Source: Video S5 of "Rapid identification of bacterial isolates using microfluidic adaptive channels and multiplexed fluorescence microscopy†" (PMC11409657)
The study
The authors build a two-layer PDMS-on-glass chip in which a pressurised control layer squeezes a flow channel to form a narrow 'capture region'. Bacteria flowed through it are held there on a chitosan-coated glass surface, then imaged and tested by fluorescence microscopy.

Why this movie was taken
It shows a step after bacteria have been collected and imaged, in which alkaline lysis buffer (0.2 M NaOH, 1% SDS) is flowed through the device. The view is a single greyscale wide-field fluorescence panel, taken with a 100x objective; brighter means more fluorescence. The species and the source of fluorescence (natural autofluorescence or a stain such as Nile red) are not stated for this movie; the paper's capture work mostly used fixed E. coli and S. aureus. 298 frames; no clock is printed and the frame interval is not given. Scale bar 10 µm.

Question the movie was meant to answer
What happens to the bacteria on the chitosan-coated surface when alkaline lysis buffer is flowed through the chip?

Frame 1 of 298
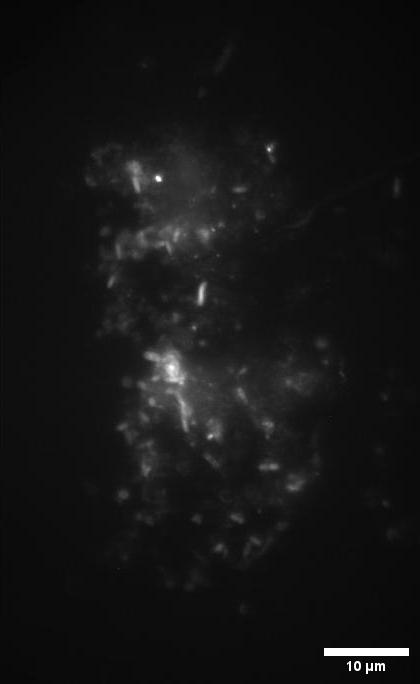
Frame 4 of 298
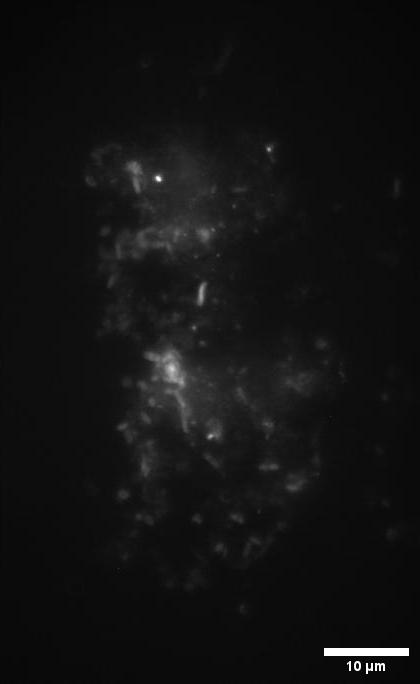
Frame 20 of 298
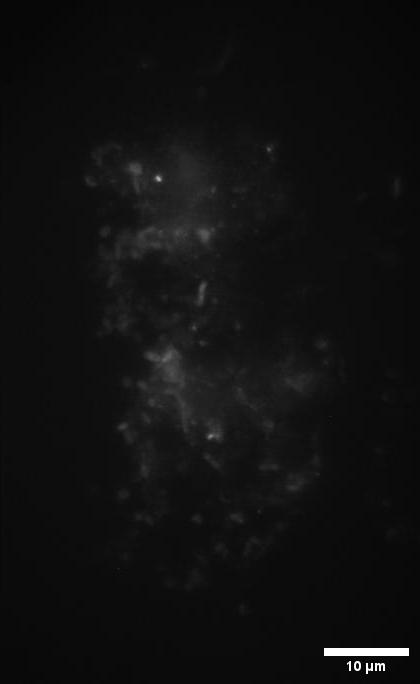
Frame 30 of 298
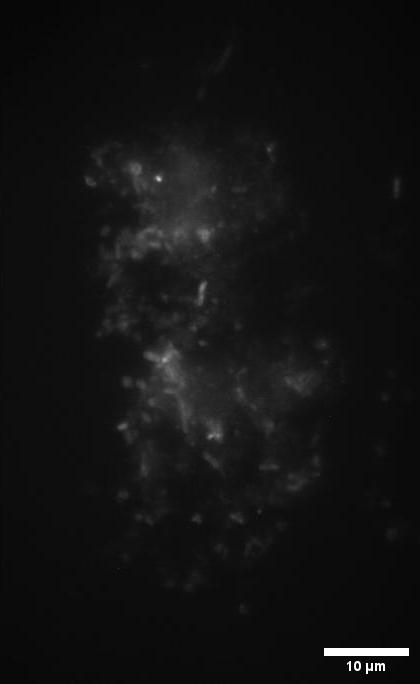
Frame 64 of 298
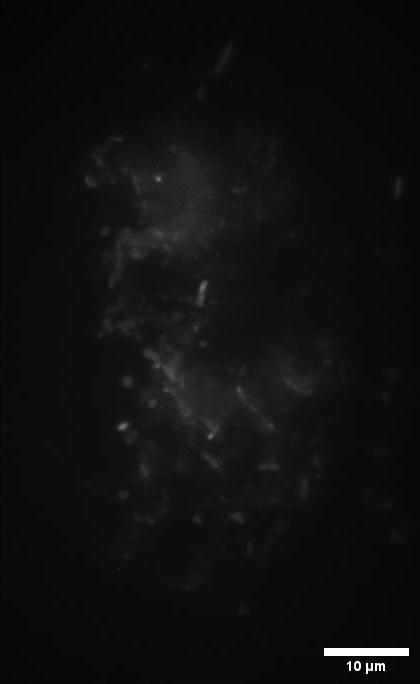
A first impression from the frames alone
Attached bacteria fade, then brighten again, and isolated peripheral cells brighten most. Seen: after the initial fade the attached rods brighten from about frame 24 to 41 without moving. The far-right rod and lower-left body exceed their starting level, and the long rod beyond the upper edge is easier to see at 51-64 than at frame 1. The central rod recovers only partly, clumped material then declines, and the compact speck does not take part. Known: photobleaching cannot raise signal; alkali can change a pH-sensitive fluorophore, and SDS can change the partitioning and quenching of a lipophilic dye. Inference: the rise may mark buffer arrival at each cell, before most detachment. The edge bias could mean better buffer access, less earlier bleaching away from the illumination centre, or dye moving from dissolving clumps to other cells.

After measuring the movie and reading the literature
Held bacteria briefly brighten before lysis buffer clears them
In one movie of alkaline detergent flow, 124 of 154 glass-bound objects stopped fading and brightened together by more than a fifth, typically by half, before fading and washing away; why is untested.

Two limits come first. The movie has no buffer-only control, clock or dye identity, so the cause cannot be tested. And the edge claim largely failed: 6 of 28 objects outside the deposit rose more than two-fold, against 16 of 126 elsewhere, and rise did not depend on distance from the middle of the field.

What is seen is a real brightening. While alkaline SDS buffer flows over captured bacteria, objects fade, then 124 of 154 rise by more than a fifth between frames 18-22 and 38-42, median 1.53-fold; 74 pass their starting level and 11 do not rise. Choosing objects without the bright frames gives 104 of 140 or 115 of 152. Four other windows gave none. These objects include rods, clumps and specks. The far-right rod, long upper rod and lower-left body pass their start; the central rod recovers partly; the compact speck keeps falling.

Objects did not move and empty corners barely changed. Compression jumps at frames 24 and 38 blur the onset, but the rise continues between them. Refocusing is unlikely: one rod's light doubled with slight narrowing, and whole-field light rose. Neighbours do rise alike, which could suggest changed illumination, but only within about 30 pixels, where measuring areas can overlap; no smooth pattern fits, and non-risers sit beside risers. Specks are imperfect references, since their decay slowed during the rise. An optical cause therefore remains open.

Brightening precedes most loss: peak near frame 39, and only 5 of 124 risers had lost three-quarters of their peak by frame 60. Sparse objects rise slightly later, against easier buffer access.

The likely cause, by inference, is that arriving buffer changed the brightness of fluorophore already present. The nearest paper opened, PMC12854627, shows detergents relieving dye self-quenching in synthetic vesicles. Nile red dimers vanish in SDS micelles. Flavins are quenched in most flavoproteins, but free flavin should be dim at such pH (general knowledge).

No other movie of the paper appears to show lysis, so repetition is untestable. Their objects rarely rise: 6.6% above 1.2 in the S. aureus movie, though 18% in its first window. The paper says only that the buffer can release bacteria; Figures 1, 3, 5 and 7 and the supplement text do not report the rise. What is left as new is one unreplicated case in held bacteria, probably ordinary dye chemistry.

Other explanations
1. Illumination-geometry change (HILO ~2° below TIR) from flow, roof height or refractive index. For: field-wide and almost synchronous; neighbouring objects rise alike (r 0.30 v null 95% -0.23 to 0.18). Against: that similarity exists only under ~30 px, comparable to overlapping measuring rings (r 0.28 at 10-20 px, 0.02 at 30-50 px), initial fading shows the same pattern, and no smooth field fits; corners unchanged. Specks at another height or bleaching faster could mislead. 0.17.
2. Refocus. For: far-right rod narrows (minor SD 2.91 to 2.67 px) and the long rod's faint arc becomes a filled rod. Against: far-right integrated signal 1957 to 4346; whole-field gain ~38%; deposit sharpness ratio does not improve (0.567 at frame 20, 0.53 at 40). 0.05 as main cause.
3. Lamp step or compression: corners flat, rise continues within a segment. 0.02.
4. Dye transfer from clumps to isolated cells: sparse objects rise slightly later, but clumps rise at the same time and total signal grows. Possible contributor, 0.1.
5. Better buffer access at the edge: sparse objects rise later, not earlier. Less earlier bleaching at the edge: fade uncorrelated with radius or the illumination proxy; long rod had already faded to 0.46. Both disfavoured.
6. FISH-probe release by alkaline RNA breakdown: possible, label unstated; untested.

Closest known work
NEAREST: PMC12854627 (opened, passages read). Same: detergent on a membrane raises fluorescence by dequenching; SDS raises the lifetime of DiI in vesicles, Triton raises intensity 24%. Differs: synthetic vesicles, pH 8 buffer, cyanine dyes, no cells, no alkali. Left as new: the rise seen in surface-held bacteria under NaOH/SDS flow, n = 1 movie, before most loss of signal.
PMC9697745 (opened, passages): Nile red dimers peak below the CMC, absent in SDS micelles; solution only.
PMC3565358 (opened, passages): flavoproteins mostly quenched; FAD lifetime flat pH 5-9 in solution; does not reach pH 13.
PMC6092379 (opened, passages; new-protein-synthesis requirement from its abstract): stress raises E. coli autofluorescence but needs protein synthesis, so not an explanation for fixed cells, if these are fixed.
PMC5133902 and PMC10328223 (not opened; search openings only): NaOH or NaOH/SDS lysis of bacteria; no brightening in the openings.

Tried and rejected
Duplicate frames: none. Drift: negligible. Lamp step: corners flat. Keyframe sawtooth: real but too small. Defocus: signal not conserved. Selection on bright frames: small effect. Travelling buffer front: no x or y trend. Radial edge bias: none. Smooth illumination field: R2 -0.004. Compactness as predictor of non-response: rho -0.12, p 0.14, so 'specks do not take part' is not a class rule. Two specks pause or tick up slightly around frames 23-31 before falling (speck 70.5 to 73.8 at frames 23-25; second speck 23.2 to 29.1 at 22-25), partly on the keyframe step. The first speck's decay rate slowed from 0.026 to 0.018 per frame (4-px aperture) during the rise, so specks are imperfect negatives.

